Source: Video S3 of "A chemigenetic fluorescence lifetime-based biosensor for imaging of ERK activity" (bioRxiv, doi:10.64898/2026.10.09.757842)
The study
The authors build WHaloEKAR, a single-fluorophore sensor of ERK kinase activity based on circularly permuted HaloTag labelled with a far-red dye (JF669). It is read by fluorescence lifetime imaging (FLIM); the sensor is designed so that phosphorylation by ERK shortens the dye's lifetime. They test it in cell lines, neurons, 3D cultures and zebrafish.

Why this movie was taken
To follow ERK activity over time in many individual cells of one culture. The cells are living HEK293T stably expressing WHaloEKAR and labelled with JF669. Human epidermal growth factor (hEGF) is added at 2 min. One panel, FastFLIM display: colour codes the average photon arrival time per pixel, scaled from 1 to 3 ns; no colour key appears in the frames, so which colour means shorter lifetime is not stated. The line also carries a membrane EGFP, not described as shown here. 15 frames, printed clock 0 to 28 min, so about 2 min apart. Scale bar 20 µm.

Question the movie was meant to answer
How does the sensor's lifetime signal behave over time in individual cells after hEGF is added, and how does it compare between cells?

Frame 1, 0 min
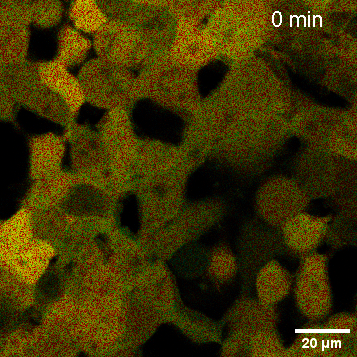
These HEK293T cells are sitting at baseline, two minutes before hEGF arrives, with ERK activity set by whatever their medium and neighbours supply. They form a crowded, nearly continuous sheet broken by cell-free gaps. Each cell carries WHaloEKAR, a HaloTag-based ERK substrate sensor holding the dye JF669. From other work, EGF binding makes EGFR dimerise and autophosphorylate, recruiting Grb2–SOS to load Ras with GTP; Raf, MEK and then ERK follow within minutes. Active ERK should phosphorylate the sensor and shorten the dye's lifetime, while phosphatases reverse it, so the signal reports a balance rather than ERK amount.

The sensor fills the cell bodies diffusely, with no sharp nuclear exclusion or membrane enrichment. Cells differ strongly in brightness, most likely from sensor expression, labelling or thickness, which lifetime should largely ignore. Average arrival times look broadly similar across the sheet; the pixel-to-pixel speckle is probably photon noise, though modest differences between cells could reflect uneven basal ERK activity. One exception is a very dim, round cell in the open area, whose arrival times already differ clearly from the rest; it probably holds little sensor, so autofluorescence or other stray light may dominate it. Several brighter rounded cells, perhaps mitotic or loosely attached, share the sheet's lifetime range. Without a key, this frame cannot say which cells have higher ERK activity; the stimulus should reveal the direction, and whether cells respond together.

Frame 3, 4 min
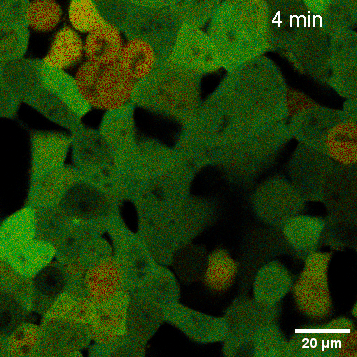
HEGF has switched on ERK signalling in most of the sheet within minutes. Arrival times are already moving in the frame stamped 2 min, nominally the moment of addition, and shift further by 4 min. Given the sensor's design, this shared shift most likely means shorter lifetimes as ERK phosphorylation outpaces phosphatases. Bright and dim cells shift alike, which argues against expression level driving it.

The response is not uniform. A cell beside the upper cluster lags at 2 min and has largely caught up by 4 min, while that cluster, a cell at the far edge and a few others stay near baseline. Sharp boundaries with responding neighbours suggest cell-intrinsic differences, perhaps in EGFR level, pathway coupling or sensor function. Some holdouts are rounded with dark, sensor-poor interiors, possibly condensed chromosomes, and mitosis can dampen EGFR signalling in other cells. Yet several rounded cells respond, so rounding alone does not explain resistance.

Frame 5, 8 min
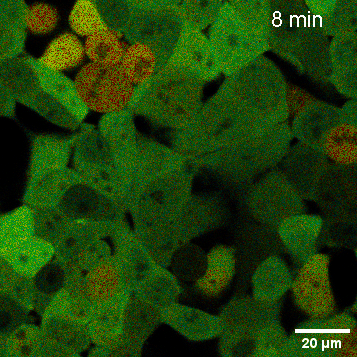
ERK signalling in most of the sheet is now holding rather than climbing. The early responders keep roughly their 4 min arrival times through 6 and 8 min, probably because sensor phosphorylation and dephosphorylation have come close to balance, although a saturated sensor would look the same. Slower cells are still catching up: a group near the lower left and the rounded cell in the open area move further toward the responders' range. The cells therefore differ in response speed as well as size.

The upper cluster and the far-edge cell with a dark central band still hold out. After 6 min of nominal hEGF exposure, simple delay is less likely for them, but a blocked pathway and an unresponsive sensor remain indistinguishable.

Cells are also closing the gaps between them, with dim, thin margins entering the central gap by 6 min and narrowing it further by 8 min. EGF drives Rac- and PI3K-dependent protrusion in other epithelial cells, so this may be spreading, though focus drift could contribute.

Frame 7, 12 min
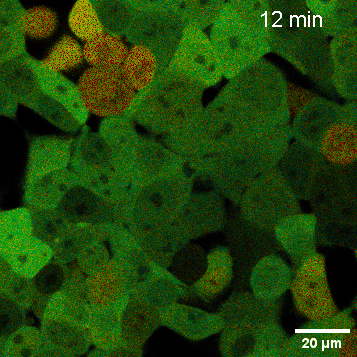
Most of the sheet is sustaining its hEGF response: responders hold their shifted arrival times through 10 and 12 min with no general drift back. ERK and phosphatases therefore still appear near balance, with sensor saturation remaining possible. The crescent-shaped cell hugging a dim neighbour stays near the position it reached at 8 min, with no gain larger than its frame-to-frame noise.

The upper cluster still holds out. An intermediate cell at its edge, which had made only a small part of the responders' shift, may slip slightly toward the holdouts, but the change is close to noise and its in-focus profile also shrinks, so early ERK shut-off is not established.

The cluster's largest cell probably carries a metaphase plate: a thin sensor-poor bar that ran steeply along its left side at 8 min lies nearer the middle at 10 min and has shifted to the opposite side by 12 min, as if the plate or the cell were turning. The dark bodies in two smaller cluster cells fade, and the far-edge cell's band is almost gone by 12 min with no division seen. Condensed chromosomes leaving the focal plane would explain this, since nucleolus-like spots sharpen elsewhere at the same time. Cell margins narrow the central gap further, but that same shift leaves active spreading unproven.

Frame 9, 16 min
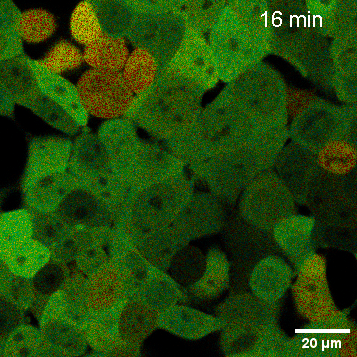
Most of the sheet is still sustaining its hEGF response: arrival times stay in the shifted range through 14 and 16 min, about 14 min after nominal addition. Sustained ERK activity balanced by phosphatases fits, but so does a sensor that is saturated or slow to be dephosphorylated. The crescent-shaped cell keeps moving toward the responders' range, so slow risers are still converging. The upper cluster does not join them, and the intermediate cell at its edge stays close to the holdouts' range.

Two holdouts look increasingly mitotic. In the cluster's largest cell the faint sensor-poor bar at 14 min lies roughly perpendicular to its 8 min direction, fitting a metaphase plate whose spindle, or whose cell, has turned; at 16 min it is fainter and may be double. The far-edge holdout's dark central band, almost absent at 12 and 14 min, is back at 16 min, now curved, in a smaller, shifted profile. Condensed chromosomes excluding the sensor could disappear and return as the cell or its spindle tilts through the focal plane; no separation is visible in either cell. Elsewhere, dim cell material now crosses the left-hand gap, consistent with spreading or a focus change.

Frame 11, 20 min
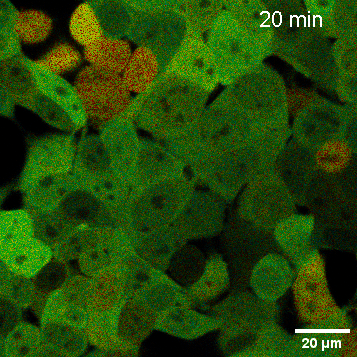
ERK signalling stays high across most of the sheet about 18 min after nominal hEGF addition, but a first, slight return appears. At 18 and 20 min responders have slipped back by roughly 6% of their initial shift; the change is too small to trust in any one cell, yet about four in five responding regions share it and the holdouts do not move. Early negative feedback is a plausible cause; in PDGF-stimulated fibroblasts a cytosolic ERK reporter also loses about a third of its peak response (PMC4023404). The crescent-shaped cell shows little clear further gain, so its slow rise is probably levelling off.

The cluster's largest cell appears to enter anaphase without joining the response. It is still rounded at 18 min, but by 20 min a faint sensor-poor band lies toward each end, roughly 12 µm apart, and its lower edge pushes into the gap below. Chromosomes moving to opposite poles while the cell elongates would explain both; the bands are faint, so the onset is only approximate.

The far-edge holdout keeps a dark central band as its profile shrinks by 20 min, which still fits condensed chromosomes, though no separation is visible. Thin strands below the spindle-shaped cells and sharper nucleolus-like spots elsewhere again point to a focus shift, leaving spreading unproven.

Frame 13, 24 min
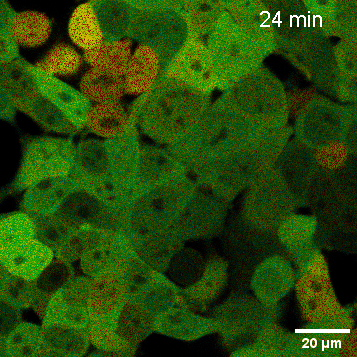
The largest holdout in the upper cluster divides over this interval, without its sensor joining the hEGF response. By 22 min it has lengthened and holds two distinct sensor-poor bands about 14 µm apart, most likely segregated chromosomes. By 24 min a waist pinches between them, fitting late anaphase leading into cytokinesis, when an actomyosin ring constricts the cell.

Both forming daughters keep the holdouts' arrival times. Mitotic silencing of ERK could explain this: in zebrafish embryos ERK activity is erased just before mitosis and returns in daughters after a variable delay (PMC7615346), and CDK1 inhibits EGF-driven ERK activation in other cells (cited in PMC6315415). A non-functional sensor is not excluded. Nor does mitosis explain every weak responder: the tapering cell beside the right-hand gap shows nucleolus-like spots, suggesting interphase, yet made only a partial shift and now lies nearer the holdouts' range.

The far-edge holdout shrinks further and loses its dark band, with no visible division, so it may be leaving focus. Most responders remain strongly shifted, but their slow return continues, reaching about 12% of the initial shift. Holdouts do not drift, so ERK activity on the sensor is probably adapting, although focus change could contribute.

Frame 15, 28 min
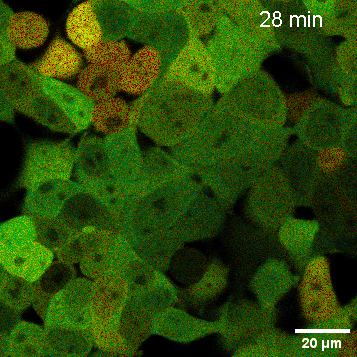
Most of the sheet ends the movie still shifted by hEGF, about 26 min after nominal addition, but it is clearly past its peak. By 26–28 min responders have returned by roughly a fifth of their initial shift, and nearly every responding region shares this. The return is uneven: one lower-left cell and a bright pair near the upper edge fall back most, while others barely move. Feedback on the EGFR–Ras–ERK pathway and phosphatase action fit, and a sensor still locked at saturation does not. Because dephosphorylation of the sensor may be slow, ERK itself could have fallen further; focus change may contribute.

The dividing cell advances through cytokinesis. Its daughters become rounder and the cleft beside their waist deepens, while their sensor-poor bands become shorter and thicker, probably as chromatin gathers into new nuclei. Full separation is not resolved. Neither daughter moves toward the responders' range. From other work, daughter cells can need 5–45 min to reactivate ERK (PMC7615346), so this silence may simply be too early to break. The tapering cell also stays apart, consistent with lasting differences in pathway or sensor function.

The intermediate cell regains a larger, brighter profile without gaining response, so focus alone does not explain its weak shift. Several gaps between cells widen, weakening my earlier suggestion of steady EGF-driven spreading; retraction or focus drift could explain this.

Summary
HEK293T cells convert hEGF into ERK activity through, from other work, EGFR, Ras, Raf and MEK, while phosphatases oppose ERK's action on its substrates. WHaloEKAR reports that balance as a change in dye lifetime. At 0 min arrival times were broadly similar across cells of very different brightness, apart from one very dim round cell. Most cells began shifting in the frame stamped 2 min, shifted further by 4 min and plateaued by 6–8 min. Slower cells kept moving; the crescent-shaped cell rose until about 16–18 min. From about 18 min the responders slowly returned toward baseline, by roughly a fifth of their initial shift at 26–28 min, while holdouts stayed flat.

The non-responders were mostly rounded cells, several with chromosome-like sensor-poor bodies: the upper cluster and a far-edge cell. The cluster's largest cell showed a plate-like bar that changed direction between 8 and 14 min, faint separated bands at 20 min, clear ones at 22 min, a pinched waist at 24 min and two joined daughters by 28 min, all without responding. A tapering interphase-like cell responded partially.

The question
The movie answers this largely. Comparing 0, 4 and 8 min shows a rapid, widespread change after hEGF; 8 through 28 min shows that it mostly lasts but declines slowly from about 18 min. Cells differ in speed (the crescent-shaped cell, 4–16 min), size of response (the tapering cell, less than half the usual shift at its peak) and whether they respond at all (the upper cluster), with sharp boundaries between neighbours. Bright and dim cells both respond, so expression does not obviously set the readout. With no colour key, shortening is inferred from the sensor's design; most responders also dimmed by about a fifth to a quarter as they shifted while the dividing cell did not, which fits. Focus changes after 0 min make some holdouts' own baselines hard to match. This movie has no control of its own; in HeLa cells the same study reports that ERK and MEK inhibitors, or loss of the phosphorylation site, abolish the lifetime decrease. Whether each silent cell here has a silent pathway or a failed sensor remains untested.

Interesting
1. A dividing cell stays unresponsive through cytokinesis (20–28 min), and two smaller cluster cells and the far-edge cell, all with chromosome-like dark bodies, are silent too. Mitotic silencing of ERK could outlast chromosome segregation; in zebrafish embryos ERK is erased before mitosis and daughters take 5–45 min to reactivate it (PMC7615346). Division is near certain in one cell; the link to silence is suggestive across about four. Test with a DNA marker, longer imaging of daughters, a phospho-dead sensor and phospho-ERK staining.

2. The tapering cell with nucleolus-like spots responds only partially although it looks interphase (8–28 min), then drifts back. It could have low EGFR, high phosphatase or poorly functioning sensor. The difference is clear, its cause unknown. Stimulate with phorbol ester, which bypasses EGFR, then stain the same cell for EGFR and phospho-ERK.

3. A crescent-shaped cell curves around a dim, round neighbour from 8 to 28 min and responds slowly. This could be simple crowding, or early engulfment such as entosis; limited ligand access might slow its response. The neighbour's arrival times stand apart from the start and barely change, so it may carry little sensor. The contact is clear, engulfment quite uncertain. Test with z-stacks of a membrane marker, fluorescent EGF and ROCK inhibition.

